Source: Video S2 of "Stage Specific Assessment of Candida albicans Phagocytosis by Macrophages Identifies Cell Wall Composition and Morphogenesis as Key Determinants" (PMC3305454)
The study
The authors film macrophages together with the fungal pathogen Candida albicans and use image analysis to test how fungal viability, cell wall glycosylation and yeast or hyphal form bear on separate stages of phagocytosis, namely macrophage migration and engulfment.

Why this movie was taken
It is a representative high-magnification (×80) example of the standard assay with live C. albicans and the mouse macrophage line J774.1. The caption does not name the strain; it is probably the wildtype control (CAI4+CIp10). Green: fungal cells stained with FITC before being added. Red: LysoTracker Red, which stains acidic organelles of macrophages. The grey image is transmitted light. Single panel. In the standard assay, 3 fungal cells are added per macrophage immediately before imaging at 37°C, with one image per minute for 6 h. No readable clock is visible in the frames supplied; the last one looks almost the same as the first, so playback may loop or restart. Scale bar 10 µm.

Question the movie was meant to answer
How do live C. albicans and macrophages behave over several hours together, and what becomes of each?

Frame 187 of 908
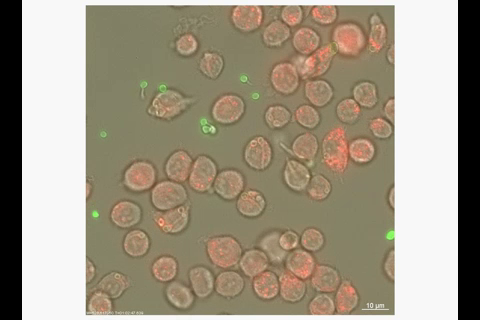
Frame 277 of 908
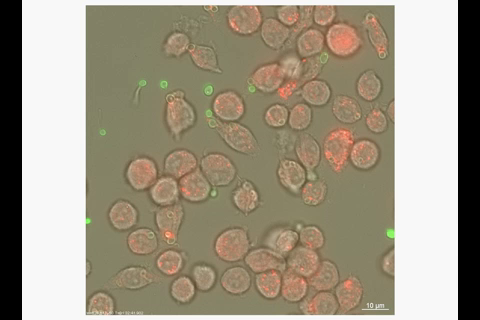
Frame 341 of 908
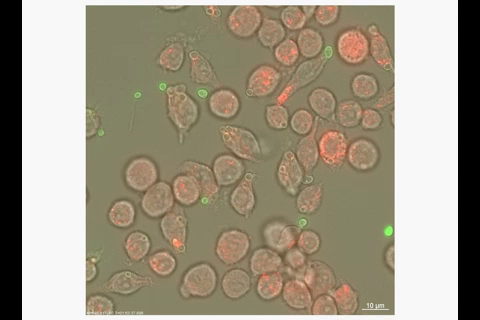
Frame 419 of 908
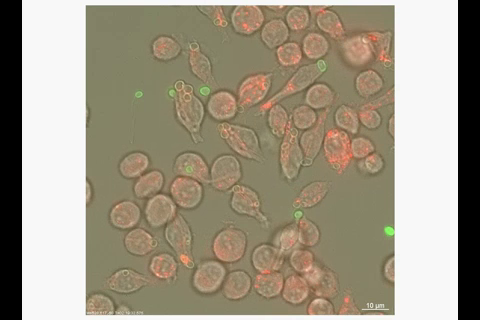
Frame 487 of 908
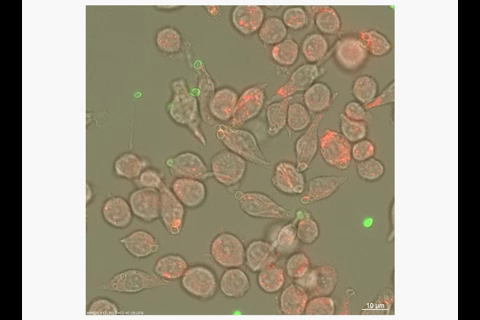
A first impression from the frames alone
Captured yeast's FITC flickers for over an hour, then settles once the yeast is drawn into the host outline. Seen: the tip yeast is pale at frame 182, then FITC-labelled to varying degrees at 208, 259, 311, 341, 389 and 441. It is pale again near 285 and 415. It moves inside the host outline by 466 and is lastingly pale by 487, while LysoTracker puncta persist in the host. The notes count at least seven swings between 187 and 341, with a free yeast steady from frame 265. Known: FITC dims at low pH, and other work reports pH flashes around growing hyphae. Inference: either the phagosome membrane leaks and reseals, or an open phagocytic cup gates intermittently around a hypha too long to enclose. The final settling together with inward movement favours an unsealed cup that closes late.

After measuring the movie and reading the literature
A swallowed yeast's green label keeps flickering
One yeast inside a macrophage switches between dim and bright about seven times in an hour and a half, probably because its acidic compartment leaks briefly and re-acidifies, as a 2018 paper on the same fungus already described.

Cause first: this movie cannot test pH, cup closure or membrane rupture. It has no ratiometric dye, depth information, outside-access probe or rupture marker. What follows is one well-measured yeast and an explanation borrowed largely from other work.

Live Candida albicans is swallowed by macrophages, loses its green brightness as its compartment acidifies, and grows a hypha that can break out. The reader saw one swallowed yeast flicker and preferred an open cup that closes late.

The flicker is real in that yeast. Centred by hand in each unique image, it has seven bright episodes between about 80 and 156 minutes, with weaker ones from about 62 minutes. Twenty-one of 78 steps exceed 10 units, against 0 of 60 and 0 of 29 in two free yeasts and 0 of 67 in a pale swallowed group. Its changes do not follow sharpness, though slow levels share a trend with it, and bleaching cannot restore brightness.

Of three swallowed sites measured, this is the only clear case. A second yeast, quiet for over an hour (0 of 74 steps), later changed strongly in 12 of 23 steps from frame 443, stayed bright for about 41 minutes, then dimmed again for about 17 minutes before brightening. Its changes do correlate with local sharpness (rho 0.44 and 0.38), so focus or movement may contribute and I do not count it as an independent repeat. The other movies give no repeat: S1 resolves single yeasts poorly, and one killed yeast in S3 dims without rebound until it is lost at about frame 244.

Two details weigh against a late-closing cup. The yeast was already pale before the swings, and the last flash, at frame 463, lies inside the host outline, although projection cannot prove enclosure. Open cups around Candida hyphae reportedly hold no protons, so each pale phase implies closure. Nor was settling final: after about 49 pale minutes, the yeast's edge and the host turned weakly green and the outline distorted.

The best account for this yeast is repeated short leaks and repair of a phagosome around a growing hypha, about 75%. That pH drives brightness, a tear drives pH, and the hypha drives the tear are inferences.

The source paper's seven figures and the text read do not report it. Westman and colleagues described 'pH flashes' before irreversible rupture in 2018, in the same fungus and a similar macrophage line. What remains new is only timing: about 90 minutes of flashing, then 49 pale minutes, in one yeast. It is a good early example of a known behaviour.

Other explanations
(1) Open cup gating intermittently and closing late (the reader's favoured reading), about 15%. For: the yeast sits at the host tip during most swings and moves inward as they end. Against: pale at 143-181, a flash inside the outline, and open C. albicans cups reported not to retain protons (PMC5897098), so each pale phase still needs closure; settling is not final. Projection cannot exclude exposure.
(2) Pump, oxidase or fungal-ammonia pH swings without a tear, about 5%. Not separable here.
(3) Focus, illumination or bleaching, about 5% for the target. Against: steady free yeast, no relation of changes to sharpness, recovery of brightness. For: the slow shared trend (rho 0.50). For the second yeast focus or movement is a live contributor (rho 0.38-0.44).

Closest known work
Nearest: PMC6134096 (opened), Westman 2018: acidic C. albicans phagosomes in RAW macrophages show 'pH flashes', up to 6 per observation, read as tears and repair before irreversible rupture. Same: fungus, mouse macrophage line, rapid reversible changes, apparent later loss of integrity. Different: ratiometric, about 3 h after infection, over 10-60 min; here one yeast over about 62-156 min, then 49 min pale. Left as new: only that timing.
PMC5897098 (opened): open cups around hyphae do not hold protons.
PMC7713255 (opened): lysosome insertion preserves the phagosome.
PMC10581180 (opened): integrity loss and hyphal folding; no flashes in passages read.
PMC4324242 (opened), same group: J774.1 phagosome maturation; no flicker in passages read.
PMC3953444 (abstract only): fungal neutralisation of the phagosome.

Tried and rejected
Automatic flicker map: dominated by edges of bright or moving cells, so not a count. Trackers for free yeast A and early C lost their cells; only B from 239 and C from 353 are used. S1 whole-macrophage windows could not isolate yeasts. The second yeast as an independent, focus-free repeat: rejected after its changes correlated with sharpness. Target and second yeast do not co-vary in 437-467 (rho -0.12, few points). S3 tracking after about frame 244 follows a drawn line, so is discarded.

